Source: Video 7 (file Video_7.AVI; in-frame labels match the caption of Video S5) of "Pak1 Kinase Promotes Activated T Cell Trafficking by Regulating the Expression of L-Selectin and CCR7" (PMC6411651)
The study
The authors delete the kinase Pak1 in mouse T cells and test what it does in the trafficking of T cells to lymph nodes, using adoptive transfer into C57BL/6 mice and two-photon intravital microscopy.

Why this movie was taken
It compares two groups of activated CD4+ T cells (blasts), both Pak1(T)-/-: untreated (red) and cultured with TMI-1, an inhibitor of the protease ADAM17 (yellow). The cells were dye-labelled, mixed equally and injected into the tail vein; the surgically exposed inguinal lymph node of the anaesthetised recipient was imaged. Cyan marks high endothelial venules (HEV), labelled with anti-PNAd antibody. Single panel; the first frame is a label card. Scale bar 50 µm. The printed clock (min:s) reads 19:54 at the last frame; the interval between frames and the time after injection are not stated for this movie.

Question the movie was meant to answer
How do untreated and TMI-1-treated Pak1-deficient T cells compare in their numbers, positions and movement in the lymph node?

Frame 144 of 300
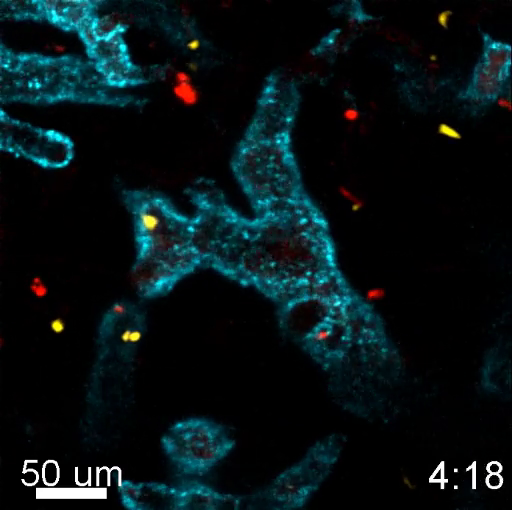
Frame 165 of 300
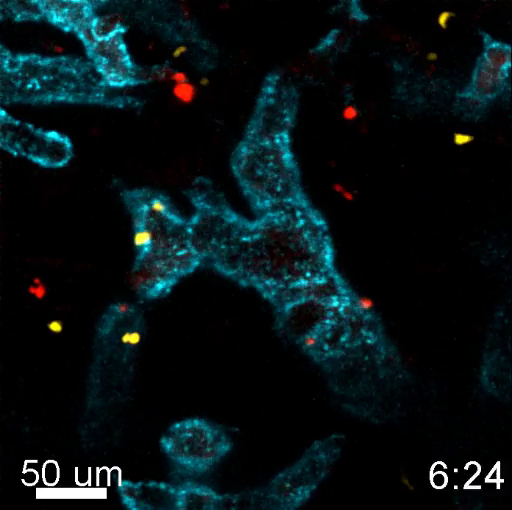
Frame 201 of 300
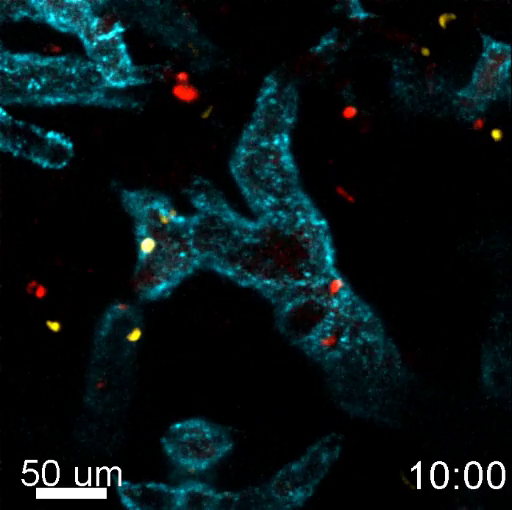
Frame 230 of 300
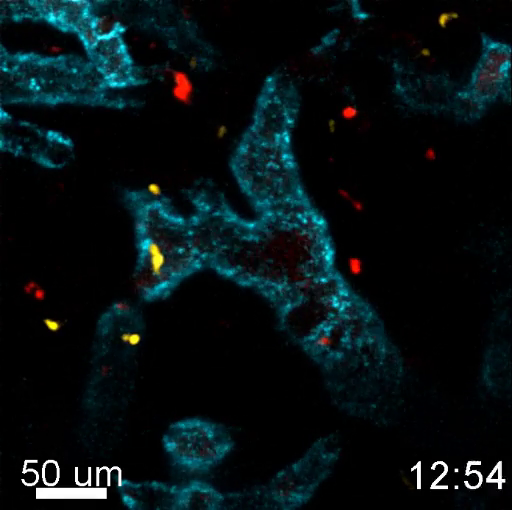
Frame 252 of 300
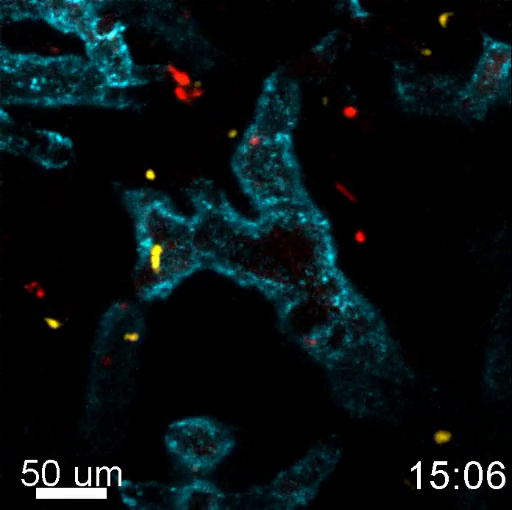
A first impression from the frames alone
The long-staying treated cell makes a slow, mostly one-way journey around the lobe and ends flattened on the wall. Frames: this cell stays on the lobe from about 3:30 to 19:54, but from the upper margin it ends near the lower tip, roughly 45 µm away, about 3 µm/min on average. It changes from round to two-lobed, then branched at 18:06-18:12, and finally a dim thin band along the PNAd margin. Its treated neighbour, starting from nearly the same place, follows the upper rim and probably crosses in about five minutes. Known: lymphocytes crawl on endothelium by integrins before diapedesis. Inference: instead of being simply stuck, this cell may search the luminal wall for a permissive gap, with adhesion and crawling intact but crossing inefficient. Retained L-selectin or loss of Pak1 could contribute. The late dimming may mean spreading, entry into the wall, or movement in depth.

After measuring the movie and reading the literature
A T cell's slow crawl along a venule
One drug-treated T cell landed on a lymph-node vessel and crept about 50 micrometres along it in stops and starts for 16 minutes, which looks like ordinary wall-crawling and was also seen in one normal, untreated cell.

Depth, junctions, flow and a wild-type group with TMI-1 are missing here, so side of the wall, searching and any treatment effect are untested. The finding rests on one cell.

A T cell entering a lymph node from blood must stick to a high endothelial venule, find a place to cross, and pass the endothelium and its stromal sleeve. The first reader saw one Pak1-deficient, TMI-1-treated blast travel one way round a venule lobe and suggested that it crawled well but crossed poorly.

The journey is real. The cell is absent in one frame and whole in the next, at 3:30, as expected for capture from blood, though a change of depth could look the same. Corrected for drift, it moves about 49 µm net along a 68 µm path in 16 min. It goes at about 6 µm/min, slows to 1-2 µm/min in two long pauses, then resumes at about 6. It elongates, bends and ends as a thin band on the PNAd-labelled wall.

Two details change. The dimming is partly shared: the three stationary yellow cells measured lose 57-77% of their signal, while a stationary red cell does not; the moving cell falls faster only in the last minutes. And the neighbour takes 7-8 min, not five, to clear the rim.

Controls argue against a special defect. In Video 5 one untreated wild-type blast arrives suddenly and stays about 16 min, though it touches another cell and its identity is only probable. Figure 1D follows one wild-type blast for 968 s from adhesion to exit, and the text reports no effect of Pak1 loss on the time to find a site and cross. Against my reading, the cells seen to leave did so within 7-16 min, and ours was not seen to leave; it lies at the long end of a handful of cells. Dwell was not counted by group. Videos 2 and 3 are parts of Video 1, so only three independent fields were compared.

Crawling along the venule to find an exit is established (PMC6581778), as is T cell crawling between endothelium and stroma at about 5 µm/min for many minutes (PMC9715433). Our cell fits either. All groups also received MECA-79 as the venule label, which, given in the footpad in another study, made T cells detour.

Conclusion: movement confirmed, routine crawling likely; impaired crossing and a role for L-selectin or Pak1 are not supported. What remains new is one more cell, in a treatment group where crawling had not been described.

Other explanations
1. Crawling in the perivascular channel, outside the endothelium, for part of the time. Published T cell speed 5.3 ± 1.7 µm/min, mean dwell 13 to 21 min, control path 54 ± 48 µm: all match. Against: only the sudden arrival suggests the luminal side. Not excluded, about 40% for the later part; it overlaps with the best explanation, since both are routine steps.
2. Retained L-selectin (TMI-1) or Pak1 loss slows crossing. For: TMI-1 raises L-selectin on these cells. Against: 1 WT cell stays as long, 1 neighbour with the same treatment leaves in 7-8 min, and the paper finds no Pak1 effect on time to find a site and cross, although it did not test TMI-1 for this. About 5%.
3. The injected anti-PNAd label (MECA-79) delays crossing. Footpad MECA-79 lengthened crossing and made T cells detour; here it was given retro-orbitally, so the effect is untested. It applies to all groups. About 15% as a contributor.
4. Two successive cells in the lobe. No gap or jump in the track. About 3%.
5. The dim end is only fading or focus. Partly true: the three yellow references lose 57-77%; shape change and the faster last drop are extra.

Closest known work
PMC6581778 (opened; nearest): after adhering, lymphocytes flatten, polarise and migrate along inguinal-node HEV endothelium in search of a TEM site, sometimes pausing; TEM takes 4-7 min; some sit in HEV pockets for many minutes. Same behaviour; differs in naive cells and no ADAM17 inhibitor.
PMC9715433 (opened): lists intraluminal crawling as the search for an exit, trans-endothelial migration of about 1.5 min, and perivascular-channel crawling at 5.3 µm/min over 50-350 µm in more than half the cells, with exit hot spots; PNAd blockade causes detours. Same speed and dwell; differs in the popliteal node and 3D stromal labelling.
PMC6411651 (opened; source): WT and Pak1-/- blasts take minutes to find a site, without a difference; not measured for TMI-1.
PMC8878872 (opened in part): review of L-selectin and ADAM17 in homing; no HEV crawling measurement in the passages read.
Left as new: only that one TMI-1-treated Pak1-/- blast does the same thing.

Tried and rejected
Splitting of one cell into two at frame 150: rejected, the large cell's area did not fall. Drift as cause: rejected, at most about 5 px against a 69 px displacement. TMI-1-specific long dwell: not supported, 1 WT cell matches and 1 treated neighbour does not. Dimming as pure spreading: not supported, the yellow reference cells fade too; the first reference boxes missed those cells and were redone. Not run: dwell counts by group in all movies. Could not be run: flow direction, depth, junctions.

